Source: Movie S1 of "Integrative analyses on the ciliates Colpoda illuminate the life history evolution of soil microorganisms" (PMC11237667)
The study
The authors isolate the soil ciliate Colpoda steinii, assemble its macronuclear genome and compare gene expression between life stages: trophonts (growing, feeding cells), resting cysts (dormant) and reproductive cysts (asexual reproduction inside a cyst wall). A second species, C. inflata, and natural strains are used for comparison.

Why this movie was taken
It illustrates the reproductive cyst stage, which most other ciliates lack. It is a single-panel light-microscopy view of C. steinii without fluorescence; no marker or treatment is mentioned, so colours are not reporters. The strain is probably the reference strain RZ4A, but the caption does not say so. The optical mode, frame interval and total duration are not stated, and no clock is visible in the first or last frame. The white scale bar is 10 µm; a cropped red scale bar is also visible in the first frame. About 363 of the 470 frames are distinct, so some repeat.

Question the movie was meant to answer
What changes, if any, can be seen in a reproductive cyst and its contents over the recording?

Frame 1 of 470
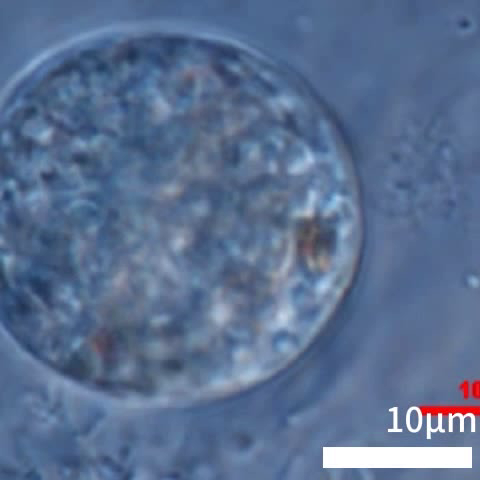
This is a reproductive cyst of *Colpoda steinii*, a soil ciliate that commonly divides inside a temporary wall rather than as a free swimmer. From other work, a well-fed trophont stops feeding, rounds up, resorbs its mouth apparatus and secretes a thin wall. It then divides, usually into two or four daughters, which rebuild their cilia and mouthparts before escaping. The macronucleus supplies the cell's transcripts, while the micronucleus carries the germline. Resting cysts, by contrast, shut down metabolism behind thicker, layered walls. The recording asks how active the contents of a reproductive cyst are, and whether they move, divide or emerge.

Here the cell is enclosed and rounded, about 25 µm across, and its cytoplasm nearly fills a thin, smooth boundary, with no broad gap like that left by a shrunken, dehydrated cell. The cytoplasm is crowded with granules and small vesicles, probably food reserves and remnants of digested bacteria; a dark brownish inclusion near the edge may be a food vacuole or residual waste. I cannot identify a nucleus, cilia or a convincing cleavage furrow. The cell could therefore be undivided, or daughters could be pressed together with their borders hidden in this focal plane. A single frame cannot show whether anything is moving.

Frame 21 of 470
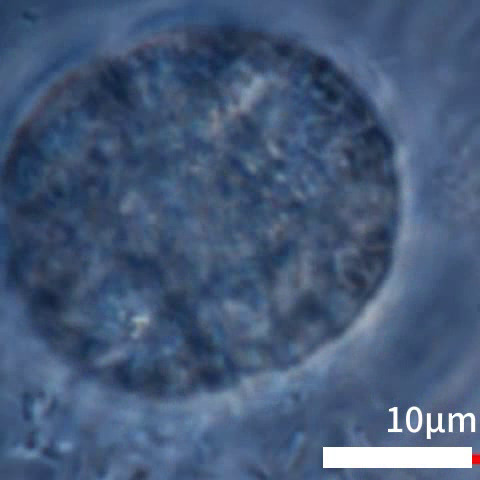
The cyst already holds two daughters, so its division was finished, at least in this plane, before or very near the start of the recording. By frame 5 a continuous oblique boundary about 21 µm long crosses the cyst. At frame 6 it ends in a notch at each side, and each half carries its own brownish inclusion near the margin, probably a food or waste vacuole. The two halves stay packed in one rounded envelope, as expected of division in a cyst.

The pair then turns. The boundary is hidden in nearly circular views at frames 7–12, returns upright between opposed notches at frames 14–18, and is no longer clear now, when focus and light also change. Each time it comes back whole rather than growing inward from the edge, so this is rotation of an existing contact plane, not a furrow forming. A pale wedge at frame 4 is probably the margin of one daughter showing beyond the other.

A shadow across one daughter at frame 5 is gone at frame 6, so it does not count as a further division. With no frame interval, the rate is unknown.

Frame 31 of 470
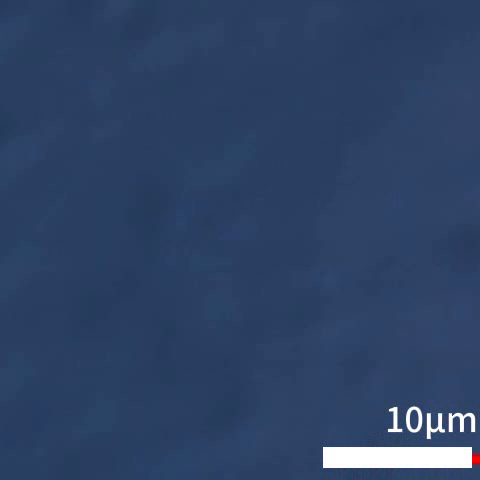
The pair of daughters turns its contact plane out of view, and the cyst shows no emergence before the stage moves away. The empty current frame is not escape or lysis: the background streaks at frame 29, the cyst itself sweeps through as a blur at frame 30, and only then is the field blank.

Before that, shallow indentations and a flattened stretch of margin at frames 22–26 fit daughters pressed together, though cortical folds could look similar. In frames 27 and 28, a sharper view shows one nearly circular body with crowded vesicles, two brownish inclusions near the periphery, probably food or waste vacuoles, and a thin outer line standing slightly away from the cytoplasm on one side, probably the cyst wall. The dark patch inside cannot be identified as the macronucleus.

No boundary is visible in that view, but the same boundary vanished and returned earlier, so this most likely looks through one daughter onto the other. Focal depth also changes here, which may help hide it.

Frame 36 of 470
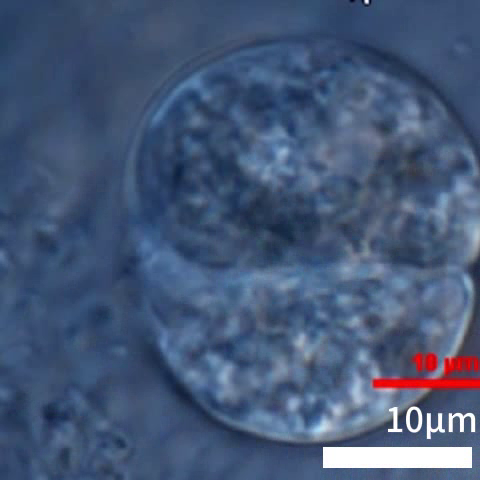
This cyst holds at least two daughters, so cytokinesis in the plane between them is complete or nearly so. A continuous boundary separates two granule-packed bodies, notched at the margin where they meet. A pale, nearly granule-free wedge at one end is probably fluid or thin cytoplasm between the rounded surfaces. A fine line standing off the upper daughter is probably the shared wall, holding the pair in a rounded package about 25 µm across. More daughters could lie above or below this plane.

The cyst was already divided when it came back into view. The upper daughter's inner edge then went from strongly bulging to flatter as its granules changed position, probably because the daughters turn against each other, although refocusing contributes. A smooth pale area in the upper daughter could be a macronucleus or a vacuole.

This is probably the earlier cyst recentred, since a blurred cyst crosses the view during the stage movement and its size and two-cell arrangement agree. The outside particles cannot be matched with confidence, so a switch to another cyst is not excluded.

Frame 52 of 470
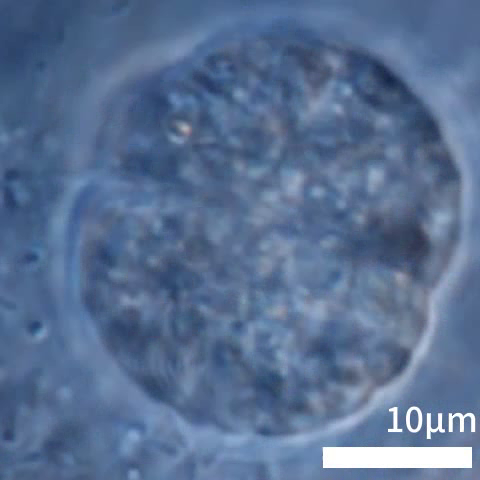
The two daughters keep turning inside their shared wall, probably driven by cilia beating against it, although no cilia are resolved. Their boundary tilts from crosswise to oblique until one daughter shows as a smooth crescent beside the other. It then disappears in a near-circular view before returning with notches on both sides. Brownish inclusions, probably food or waste vacuoles, also change place. This favours the pair tumbling together, although the daughters may slip against each other too, and refocusing adds to the change.

As they turn, one daughter presents a scalloped margin. In *Colpoda*, ciliary rows lie in grooves between cortical ridges, so the daughters have probably kept or rebuilt part of the swimming cortex. Now a pale outer line bridges the gap at one notch, fitting a thin wall that still holds both cells. I see no further cleavage or escape.

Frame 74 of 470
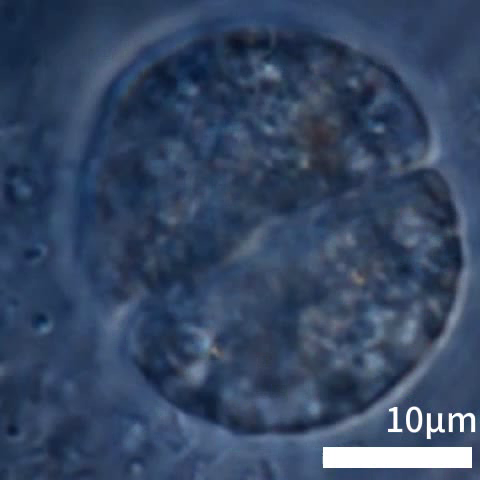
The two daughters make another turn inside their wall, and there is no sign of a new division. The near-circular view at frames 63 and 67 probably looks through one daughter onto the other. The boundary then returns at frame 71, runs clear and oblique at frames 72–73 and, by now, lies between deep notches on opposite sides, with a narrow pale gap along part of it. Particles outside the cyst barely move while brownish inclusions inside change place, so the turning belongs to the cells rather than to stage movement, although focus may also shift.

The daughters look similar in size, and each keeps its own rounded edge at the notches, supporting cytokinesis that is complete in this plane. The margin is scalloped at frames 67 and 70, consistent with ridged ciliary cortex; the fine pale streaks across one daughter at frame 59 could be ciliary rows or granules blurred by movement. Beating cilia remain the likely but unseen motor. The lower daughter has a smoother, granule-poor central region that could be its macronucleus, or simply cytoplasm out of focus. Neither daughter escapes.

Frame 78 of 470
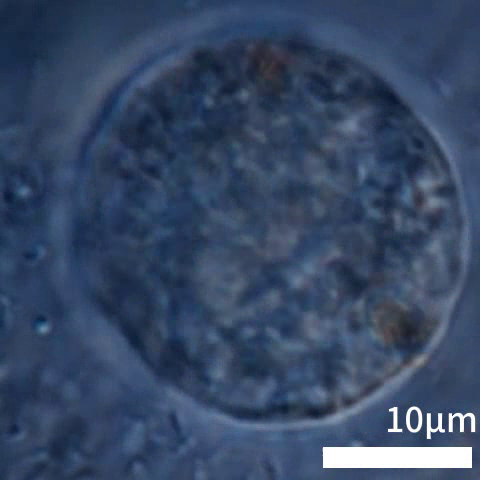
The daughter pair rolls again within its wall, turning the plane between the cells out of view. The oblique boundary fades first, the notches then become shallower, and by frame 77 the outline is nearly circular, with only a flattened stretch of margin near one former notch. Fusion of the daughters is unlikely, since the same boundary has vanished and returned before.

Two brownish inclusions track the turn. One moves steadily, about 6 µm over the interval, from inside the upper daughter to the margin. The other appears deep in the opposite half at frame 76, then sharpens as it nears the edge. Both travel the same way around the cyst while outside particles stay put, favouring rotation of the pair as a unit, with some tilting, over granules streaming separately. Some slip between the daughters remains possible.

The sharper inclusion is about 3–4 µm wide and granular, probably a food or waste vacuole. The surrounding wall looks intact, with no new cleavage or escape.

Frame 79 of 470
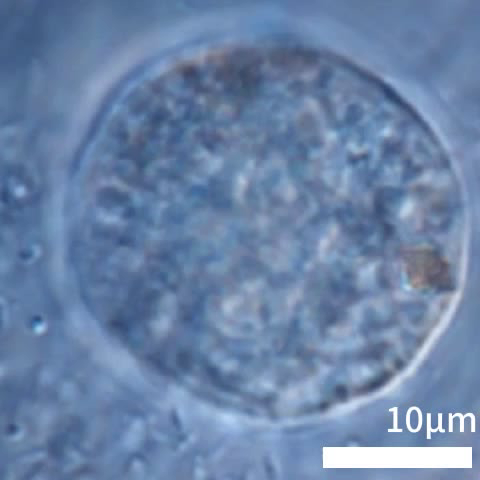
The daughters keep turning inside their wall, and this single step shows how their contents are carried along. The sharp brownish inclusion shifts about 4 µm along the margin, roughly 20° around the cyst. A fainter one near the opposite side moves the same way by perhaps half that angle, while particles outside stay in place. That fits rotation of the pair, probably by unseen cilia. The unequal shifts could come from tilting, slip between the daughters or local cytoplasmic movement, and the fainter inclusion's blurred position is uncertain.

The sharp inclusion now looks angular and reaches the cell margin, so it may be a compact solid, such as ingested debris or waste, rather than a fluid-filled vacuole. It remains inside the wall, with no sign of expulsion.

The boundary between the daughters stays out of view, and no new furrow or opening in the wall appears. Brighter illumination makes the vesicles clearer, so their finer detail is not evidence of new organelles.

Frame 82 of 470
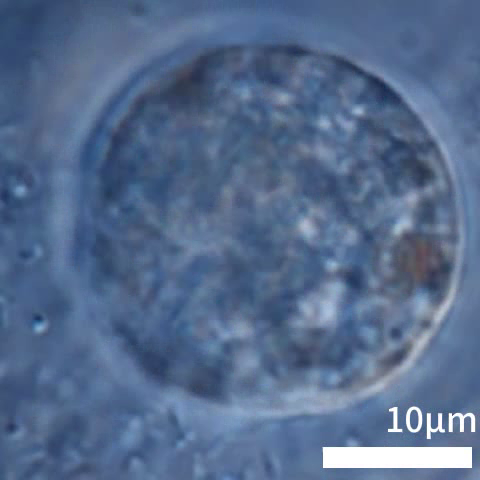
The daughters keep moving inside the wall, but they now seem to turn about a different axis. The sharp brownish inclusion stays within about 1 µm of its place while it loses focus. Meanwhile, the surrounding granules rearrange from frame to frame and the fainter inclusion shifts roughly 3 µm along the opposite margin. An axis running near the sharp inclusion would explain this, although slip between the daughters or local cytoplasmic streaming could also contribute.

The cell margin also draws away from the outer line on the side opposite the sharp inclusion, widening the gap from under 1 to about 2 µm. That line and the outside particles barely move, so the daughters probably shift or present a narrower profile within a fixed, fluid-filled wall; shrinkage is less likely over so few frames.

Short pale spokes beside the margin at frame 81 could be cortical ridges or cilia, but they are too brief to identify. The inclusion's angular shape softens as it blurs, weakening my suggestion of a compact solid. No furrow or escape appears.

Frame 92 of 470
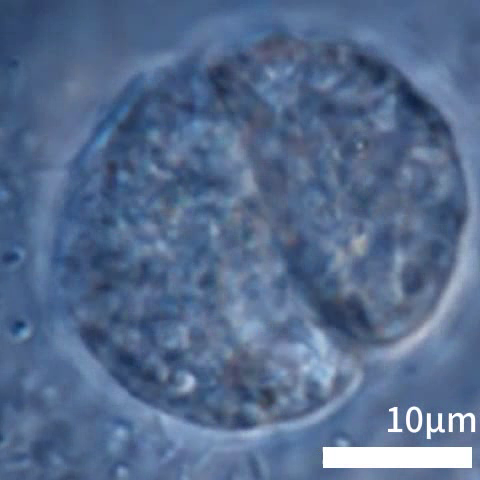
The daughters tumble rapidly inside their wall, swinging between end-on and side views faster than these frames can follow. Concentric arcs fill much of the cyst at frame 84 while particles outside stay sharp. This fits granules blurred by rotation about the viewing axis, although curved ciliary rows could look similar. The boundary and its notches return at frame 89, vanish at frame 90 and are back now, so the same division plane is turning in and out of view, with no new furrow.

The pair spans about 28 µm across the two cells now, compared with about 24–25 µm in the near-circular view at frame 82, so it is probably longer along the axis joining the daughters. The outer rim follows the cells closely and dips into the deep notch, suggesting that the wall is pliable; my earlier "fixed" wall was too strong. The brownish inclusion is sharp and angular again at frame 90, restoring some support for a compact solid. Neither daughter escapes.

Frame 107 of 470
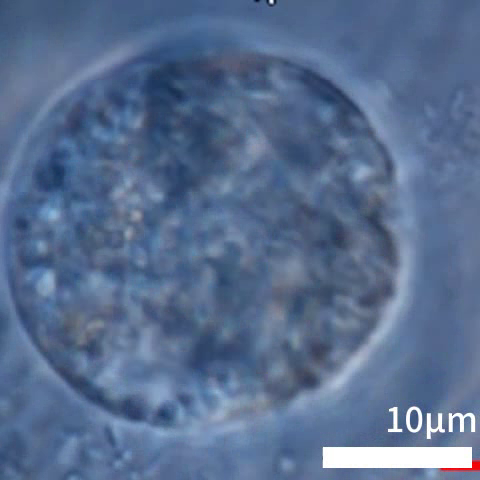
The daughters keep tumbling inside their wall, and their contact plane returns at very different angles. It runs steeply along one diagonal at frames 93 and 99, along the opposite diagonal at frame 100, nearly crosswise at frame 104, and almost upright at frame 106, with near-circular views at frames 95–97, 102 and now in between. No single fixed axis would give this sequence, so the pair turns about changing axes, and tilting or slip between the cells may add to it. Granule patterns are lost completely from one frame to the next, so turns are missed and the speed cannot be estimated.

The same two-cell arrangement returns each time, with no added boundary, which argues against further cleavage in the planes shown.

Surface detail gives some support for a swimming-type cortex. At frame 105 fine lines run along one daughter's edge and converge near its rounded end, and the current margin is scalloped. These could be cortical ridges or ciliary rows, although fast movement can also smear granules into lines, and no beating cilia are resolved. Outside particles held still until frame 105; after that the view itself moves, with probably the same cyst. I see no escape.

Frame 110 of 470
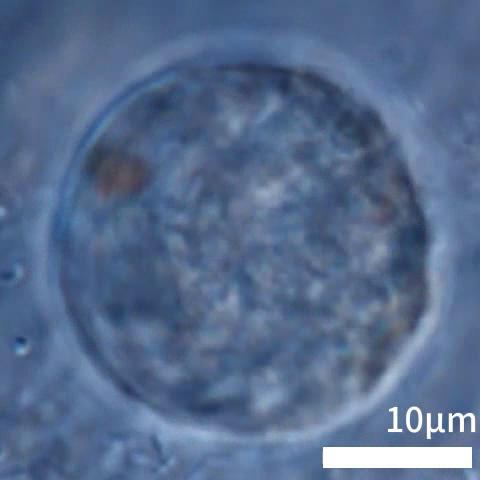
The daughters keep turning inside their wall, and the pair passes through a nearly end-on view with no new division. A small notch on one side closes after frame 107, the opposite margin becomes stepped at frame 109, and the outline is now almost circular, about 25 µm across. A brownish inclusion is a diffuse patch within the cell at frame 108, loses its colour at frame 109, and one is now clear beside the margin, with a fainter one opposite; the steps are too large to be sure it is the same body. These changes fit turning through the depth of the cyst, although refocusing, slip or local streaming could contribute. The shift of a few micrometres shared by the cyst and the outside particles is movement of the view.

One stretch of margin stays flattened while the contents beside it rearrange. It could be a patch of wall or the cells beneath it, so a flattened margin alone is weak evidence for a daughter boundary. The outer line remains continuous where visible, with no escape.

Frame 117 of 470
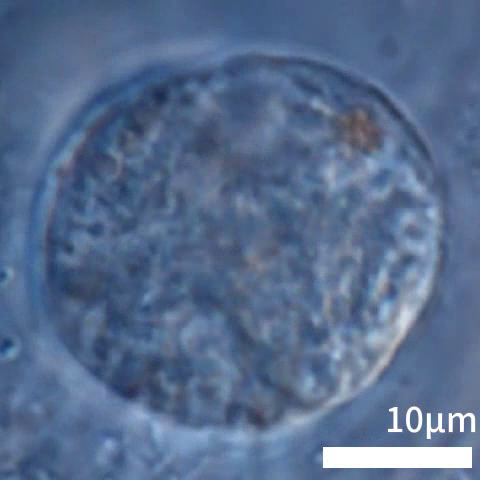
The daughters roll into a new side view, so the boundary between them returns after being hidden in the end-on view. A deep indentation and a pale, lens-shaped area appear at one margin by frame 115. At frame 116 two rounded bodies meet at notches on opposite sides, and a curved edge now runs inward from one notch. Some indentations may be surface folds, including a forming oral groove, or part of another daughter, so I cannot count more than two cells.

Pale scallops at frame 116 give way to wavy lines along a smoother edge, as expected if ridged cortex turns through the focal plane. A brownish inclusion sharpens after shifting about 9–10 µm in one frame; if it is the same one, the turn is fast relative to the frame spacing, while outside particles move less than 1 µm.

The flattened stretch of margin becomes scalloped and then rounder, so it probably follows the cells beneath rather than a stiff wall. No escape is visible.

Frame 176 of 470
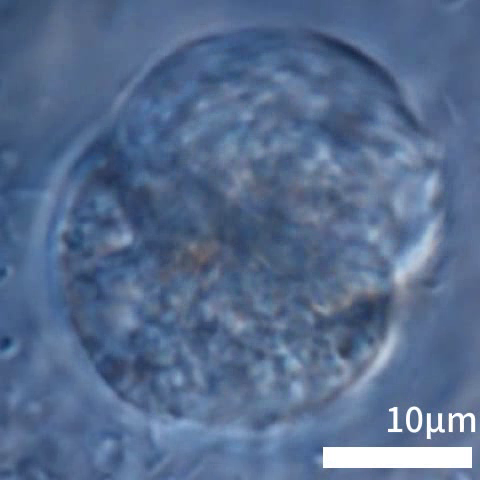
The daughters now move separately: the upper one turns while its neighbour stays largely in place. One brownish inclusion can be followed almost frame by frame over the top of the upper daughter, from its left side to its right between frames 137 and 147, about 13 µm, then a little way along the right margin before it fades after frame 162. Over the same frames the notches, a granular patch beside the left notch and outside particles hold nearly still. So the two cells can slip past each other, as separate cells could, and rotation of the pair as a unit does not fit this stretch.

Frame-to-frame change drops sharply after frame 121 with no change in the cyst's appearance, most likely because playback is slower from here, so the cells need not have calmed down.

Curved streaks in the upper daughter at frame 137 and now fit ciliary rows or blur from its turning; cilia remain the probable motor. The lower daughter is not inert, as its flattened right margin becomes rounded by the current frame. The granular patch looks like a small lobe, probably part of the lower daughter bulging round its neighbour, though a third cell is possible. The outer line still bridges the left notch, and neither daughter escapes.

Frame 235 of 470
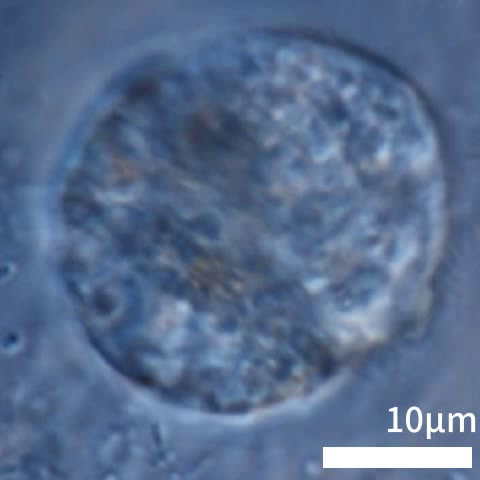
The upper daughter keeps turning against its neighbour, supporting independent movement of two separate cells. Between frames 189 and 216, its brownish inclusion passes from the upper left over the top to the right margin and then downward, roughly half a clockwise turn and the same path as the pass before it. Over the same frames, a fainter granular inclusion near the middle, probably in the other daughter, shifts only a few micrometres and outside particles hold still. Curved pale streaks beside the turning margin run along the direction of motion, so they are more likely granules blurred by the turn than ciliary rows.

At frame 215 the travelling inclusion lies in a clear crescent, probably the upper daughter's edge showing beyond its overlapping neighbour. Another brownish patch, at the upper left, sharpens at frame 226 and does not join the circuit, so the near-stationary daughter probably carries two inclusions.

The right notch has moved about 6 µm down the margin, so the contact plane is more oblique. The lower daughter rearranges too: by now the left lobe is no longer distinct and a small round vacuole-like body appears lower down. No new furrow or escape is visible.

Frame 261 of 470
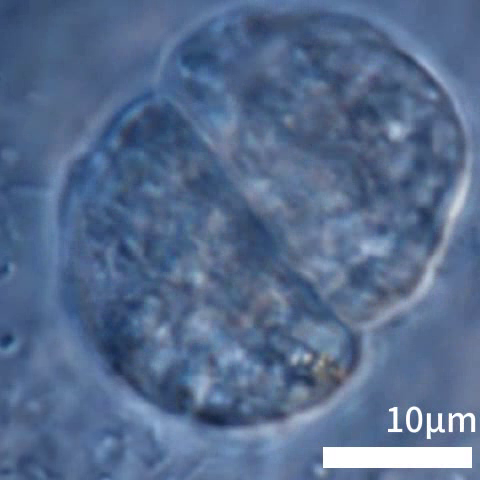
The daughters move from partly overlapping to side by side, which brings their contact plane into view without a new cleavage. Notches deepen at both ends from frame 244, and a continuous boundary about 20 µm long joins them by frame 257. The package lengthens across that plane from roughly 27 to 29 µm while outside particles hold still, so most of the change is probably reorientation with slight cell shape adjustment, probably powered by unseen cilia.

Each daughter carries its own inclusion. The lower cell's shifts toward its right tip, about 6 µm after frame 252, while the upper cell's stays near the left end and then fades. At the tip it resolves into several refractile grains, so a granule-filled waste vacuole or crystal cluster fits better than a compact solid. Curved parallel lines in the upper daughter at frame 257 could be ridged cortex or blur from its turning.

A pale veil at the right notch is gone by frame 252, and the rim now follows the indentation. The wall is probably pliable; neither rupture nor escape is visible.

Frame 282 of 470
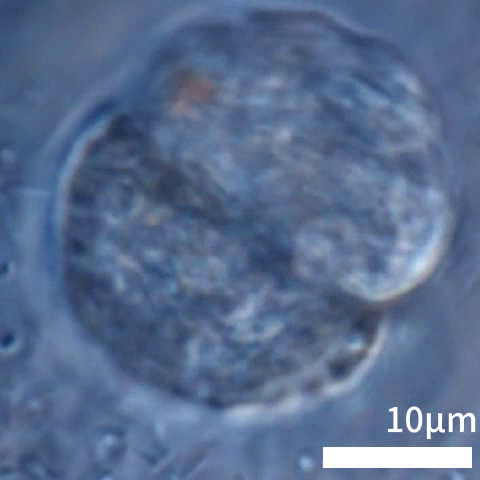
The daughters move from side by side into partial overlap, with the upper one still turning against its neighbour. Their boundary stays clear until about frame 275. By now its middle is obscured, while the upper daughter's rounded end bulges over the right notch; refocusing may add to this. Outside particles hold still, so the cells themselves have shifted.

A brownish inclusion appears in the upper daughter near the right notch at frame 271 and reappears near its upper left now, about 19 µm away. Fainter patches along the contact face at frames 275 and 279 could trace its route. If these are one inclusion, the daughter has continued its earlier clockwise turn, this time showing the half of the circuit that runs beneath. The lower cell's inclusion blurs and fades by frame 268, probably as it leaves focus.

Parallel streaks cross the upper daughter along its direction of turning, so they are probably granules blurred by movement. The evenly spaced bands lining the lower one's left margin are better evidence of ridged cortex; ciliary drive remains probable but unseen. A pale outer line spans the left notch, away from the cell margin, so the wall probably still encloses them. No new furrow or escape is visible.

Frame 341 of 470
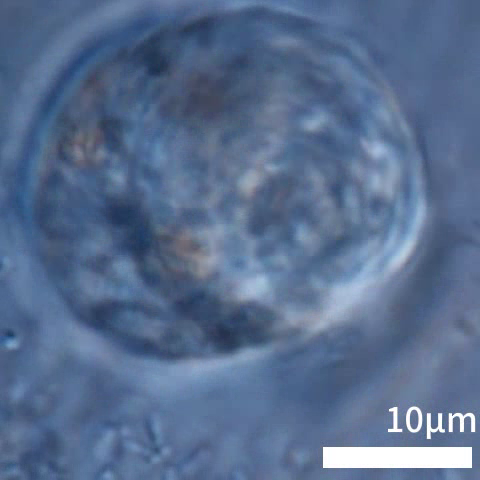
The upper daughter makes another clockwise turn while the pair rolls from side by side into end-on overlap, and the whole package moves as well. At frame 292 notches and a clear oblique boundary separate the cells, with the upper daughter's inclusion in its rounded tip. That inclusion is at the upper left by frame 308, over the top at 312 and at the right margin by 320, a shorter turn in frames than the earlier ones. Two inclusions in the other daughter shift only a few micrometres meanwhile.

The boundary fades by frame 302, and a near-circular view with concentric arcs follows at 311; the arcs are centred on the turn, so they are mostly rotational blur. The package then lengthens crosswise to at least 28 µm at 331, as the upper daughter protrudes to one side, and is about 26 µm wide now.

In the last step the other daughter's two inclusions shift together by about 3 µm, and the left and lower margins move similarly, while outside particles stay put. The package has therefore rolled or been pushed, probably by ciliary beating, so that daughter no longer keeps still. A pale wedge spans the right notch at 302, probably fluid beneath the wall. Neither new cleavage nor escape is visible.

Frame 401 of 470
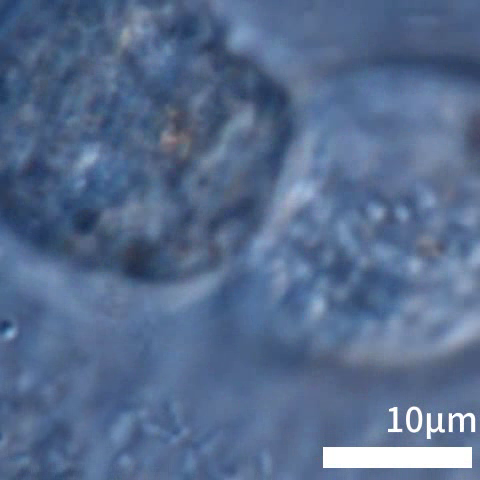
One daughter is now leaving the shared package, the first visible sign of emergence. It is the upper daughter that had been turning: its brownish inclusion runs clockwise over the top at frames 343–351 and into a pale lobe bulging from the right margin. The lobe widens by 361, a large body lies mostly outside its sister by 371, and by 381 two rounded cells sit side by side, touching but deeply notched. No narrow waist is visible on the way out, so any opening is broad or the wall stretches. Outside particles barely move during this, so the cells are moving.

The left body narrows from about 26 to 20–21 µm, and the newcomer is about 22 µm tall. Together they would match the original package's volume, which favours separating daughters over a second cyst drifting in. In *C. cucullus* resting cysts, an expanding vacuole ruptures the outer wall and the cell emerges inside a flexible membrane [PMC4070682]; no such vacuole is identified here, and ciliary pushing may contribute.

I see neither a tear nor an empty wall. A smooth rim around the newcomer at 391 could be such a membrane or its own cortex. Fine texture just outside the sister's lower margin changes shape from step to step at 381–385 and could be beating cilia or a membrane scrap. Both cells keep shifting through 401.

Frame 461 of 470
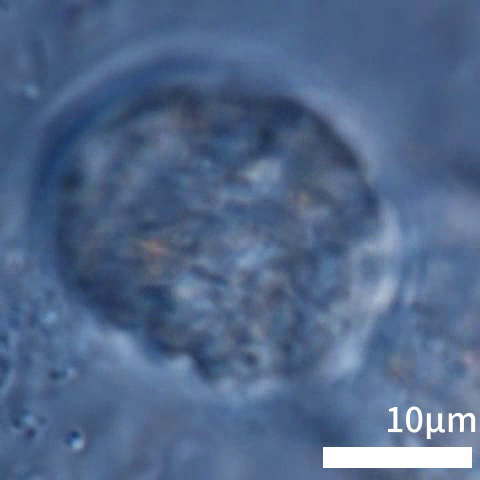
The emerged daughter now moves beside its sister, which stays behind in what is probably the now roomy cyst wall. The emerged cell slides about 9 µm along its sister and draws slightly apart by frame 431, then swings back against it by 441. The remaining cell largely keeps its place among the outside particles, so its apparent displacement is mostly movement of the view.

A smooth line stands 1–2 µm or more off the remaining cell from frame 441, widest on the side away from its sister. That fits fluid space left when the sister departed, although focus may exaggerate it; the exit remains hidden.

The remaining daughter is still active. Its brownish inclusion shifts only several micrometres, but streaks across it change direction from frame to frame at 444–450, which fits quick rocking that smears its granules. Notches appear along its lower margin by frame 461, possibly cortical ridges or the oral groove. Diagonal streaks on the emerged daughter at 421 could likewise be ciliary rows or movement blur. At 431 its inclusion sits inside a pale, rounded compartment, favouring a food or waste vacuole. The second daughter has not visibly escaped.

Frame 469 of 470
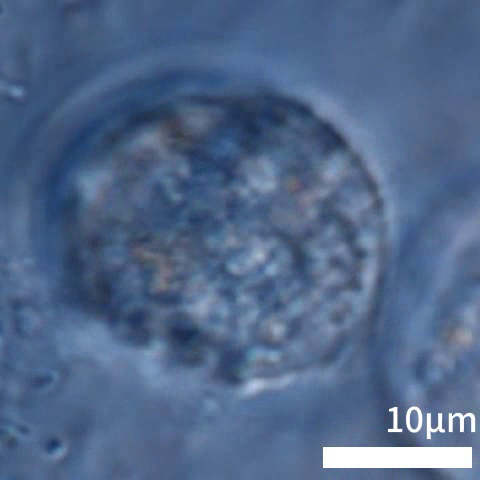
The emerged daughter draws away from its sister, which stays behind and still has not visibly escaped. Its brownish inclusion barely moves until frame 466, then travels about 3–4 µm away by frame 469. The pale line pressed between the cells gives way to a clear gap, so no cytoplasmic bridge is apparent in this plane. Cilia probably drive the movement; the outside particles shift only about 1 µm, at the last step.

A smooth outline stands off the emerged cell's granules and moves away with them. It could be clear cortex, an optical halo or a stretched inner cyst membrane, so the cell may not yet be fully free.

The remaining daughter turns little: its inclusions shift only about 1–1.5 µm. Arcs at frames 464–466 curve around the nearly still left inclusion and then give way to granules, which fits a brief rocking turn about an axis near that inclusion, although ciliary ridges passing through focus could look similar. Its lower margin stays scalloped, favouring real cortical ridges or an oral groove over a passing blur. The outer line on its far side persists, probably the remaining wall, though no opening is visible.

